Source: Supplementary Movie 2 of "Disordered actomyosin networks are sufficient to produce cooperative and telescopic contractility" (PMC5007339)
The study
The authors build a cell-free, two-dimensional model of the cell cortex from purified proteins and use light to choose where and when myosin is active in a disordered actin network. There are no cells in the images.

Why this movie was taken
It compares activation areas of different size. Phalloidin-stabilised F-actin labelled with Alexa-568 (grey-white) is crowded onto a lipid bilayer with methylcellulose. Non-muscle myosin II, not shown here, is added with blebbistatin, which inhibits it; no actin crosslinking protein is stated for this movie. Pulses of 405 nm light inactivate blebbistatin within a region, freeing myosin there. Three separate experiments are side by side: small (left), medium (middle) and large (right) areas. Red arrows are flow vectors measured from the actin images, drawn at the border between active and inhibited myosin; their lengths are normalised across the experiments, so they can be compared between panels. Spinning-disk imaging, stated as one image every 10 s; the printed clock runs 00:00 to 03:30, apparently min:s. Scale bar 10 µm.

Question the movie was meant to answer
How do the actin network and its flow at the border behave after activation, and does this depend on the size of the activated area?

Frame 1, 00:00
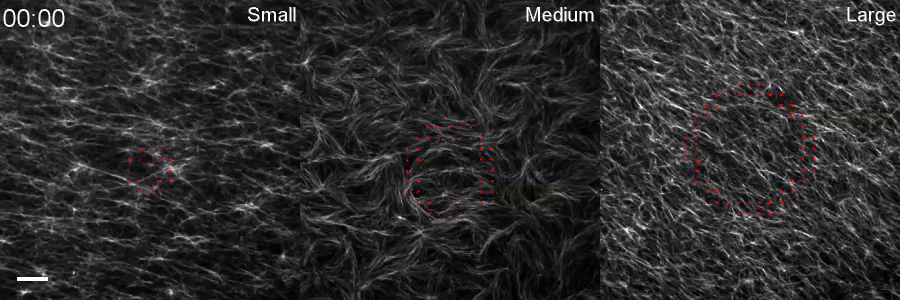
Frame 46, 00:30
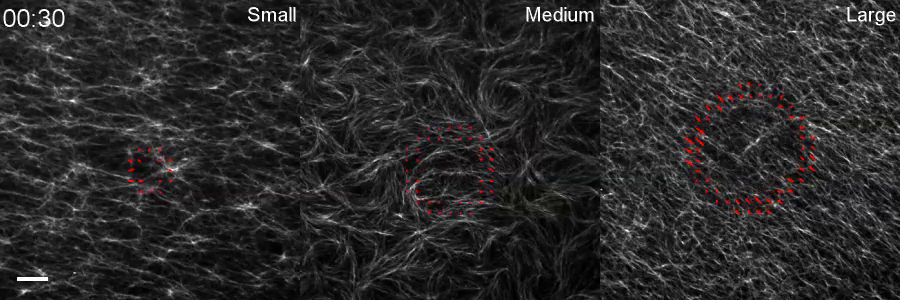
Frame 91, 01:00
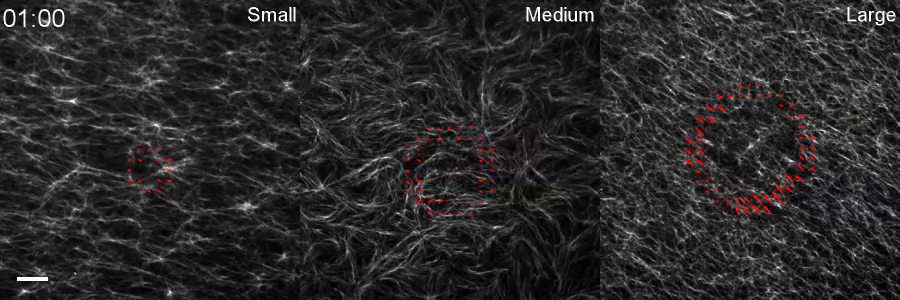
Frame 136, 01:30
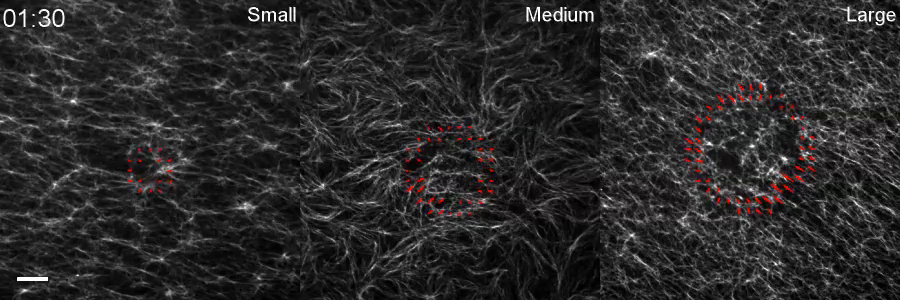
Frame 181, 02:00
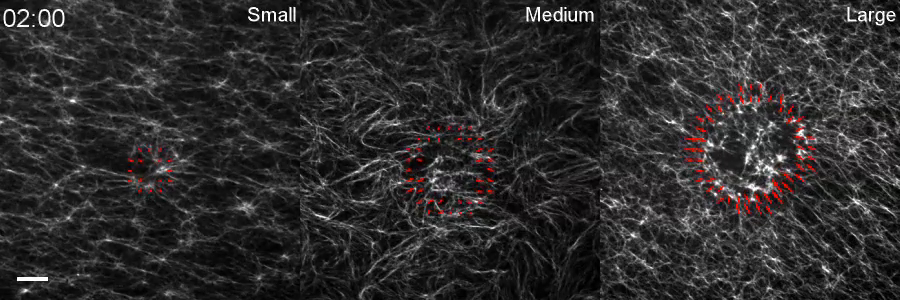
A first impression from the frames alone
Border flow begins along the filament alignment and becomes radial. Seen: between 00:20 and 01:10 the longest vectors lie mainly at the lower/lower-right and left/upper-left edges and run obliquely, roughly along the original filaments. The upper-right and lower-left flanks stay weak. By 02:00-02:20 nearly all vectors are radial and outside strands have straightened toward the area. Inference: aligned filaments transmit tension first, and the flow then builds radial paths that carry it elsewhere. The background treats the network as disordered, so this transition from axial to radial pull is worth measuring.

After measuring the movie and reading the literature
Actin sheet contracts mainly along its grain
When motors are switched on in a round patch of a purified actin sheet, the sheet shortened mainly along the direction its filaments already pointed in all 4 recordings measured, but only 1 of the 4 then went on to pull inward equally from all sides, and only for a while.

The Large sheet is not isotropic when the light comes on: its filaments point along 145 deg with coherency near 0.5. Tracking the actin itself, material at the two ends of that axis moves inward at about 1.6 px per 10 s (0.05 um/s), the flanks at about 0.3. Both ends move inward, so it is not drift, and warping a real image by known amounts shows the method is biased, if at all, the other way. The reader's observation holds.

Inflow is larger along the starting direction in 4 of 4 experimental fields: the three panels and Movie 1. One near-isotropic simulation contracts almost evenly. Three of the four sheets lie near horizontal, so only Large distinguishes filament direction from image direction. Nor is the time course shared. Large and Small are axial from the start; Medium and Movie 1 become more axial before they relax. Only Large (1 of 4) reaches equal flow, at about 150-170 s, and its ratio rises again as the sheet tears and tracking degrades.

The reader's account of the change, axial tension rebuilding into radial paths, is only partly supported. In Large, axial pull does not weaken while flank flow grows: the difference stays near 1 px per 10 s to 130 s. Near-border flank strands are only neutral when flank flow has risen fivefold, and farther ones never become radial. Turning by the measured flow explains part of this in Large but predicts turning in Medium that does not happen.

My preferred reading is an inference: motors shorten an aligned sheet along its grain, then pull more evenly once contraction scrambles it. Large and Medium fit broadly. Against it, Large stays strongly axial after its inside order has halved, and Movie 1, with little internal order, stays axial to 300 s. Anisotropic transmission through the sheet would look alike. Neither alignment as cause nor the motor mechanism was tested; that needs rotated or graded sheets, an experimental isotropic sheet, and myosin imaging.

The paper shows that sheets differ in alignment, that strain is locally anisotropic and that F-actin becomes radial, but in what I read does not relate flow to the starting director. It assumes negligible azimuthal dependence after 60 s; its radial fraction would be 0.79 for purely axial inflow (inference), so it cannot exclude this. Supp Fig 4 and others were read only as legends. That alignment makes active stress anisotropic is established theory. This is a new case of a known principle, useful as a caution on the symmetry assumption.

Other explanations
1. Outside strands are rebuilt into radial paths that carry the flow (first reader). FOR: in Large, near-border flank orientation goes from -0.45 (tangential) to about 0 by 130 s and +0.18 at 170 s; in Medium it stays tangential and flank flow stays weak. AGAINST: in Large flank inflow has risen fivefold while those strands are tangential to neutral; strands farther out never become radial; axial pull does not fall meanwhile. Lagged correlations alternate in sign and decide nothing. About 25%.
2. Passive turning by the flow. Advecting the first image by the measured flow gives -0.26 where the real Large flank is -0.08 at 120 s, and over-predicts radial order along the axis (0.57 against 0.41). In Medium it fails the other way: predicted -0.11, real -0.24 at 160 s. At most a part.
3. Anisotropic transmission (stiffness or drag) with isotropic motor stress: same axis predicted; cannot be separated here. About 35%, possibly alongside the main explanation.
4. Tracking bias or drift: against it, synthetic warps (Large only) and opposed inward motion in Large and Medium.
5. A fixed image-axis bias, uneven light or uneven myosin: fits three near-horizontal fields but not Large at 145 deg; one panel cannot exclude local unevenness. About 10%.

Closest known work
Nearest opened: PMC5117871 (eLife 2016, passages). Its theory states that active stress is isotropic in disordered actin and that alignment can make it anisotropic; furrow shape in the worm zygote needs that term. Same principle; there in vivo and inferred from shape. Left as new: direct measurement, in four crosslinker-free fields, that inflow to a round active patch is larger along the starting director, with one field changing to equal flow.
PMC5007339 (source, opened): same data; alignment and local strain anisotropy given separately, not linked.
PMC5067607 (opened passages): light-released myosin in gels that start isotropic; anisotropic attachment creates alignment, the opposite causal order.
PMC9669029 (2022, opened passages): 405 nm activation and nematic order measured, but the passages concern myosin motion and network architecture.
PMC11043346 (abstract only, not opened): architecture and mechanical work.
Eight searches found no direct match, in open titles and abstracts only.

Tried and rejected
Reading the drawn arrows (no heads visible; actin tracked instead). Drift. Aperture bias (Large only). Lag between flank orientation and flank flow: signs alternate, no usable order in time. Passive advection as sole cause of turning: fails in opposite directions in Large and Medium. A first drift script failed and gave nothing. A chance probability for four matching axes was dropped, because three directors are near horizontal and independence is unknown. A size effect cannot be tested: size, alignment and density differ together with one field per size. Movie 1's centre and radius were estimated from its flow, not from a drawn border. Side note, unresolved: the Large ring is about 21 um in radius by the movie's scale bar, while Fig 4b gives 37 um.

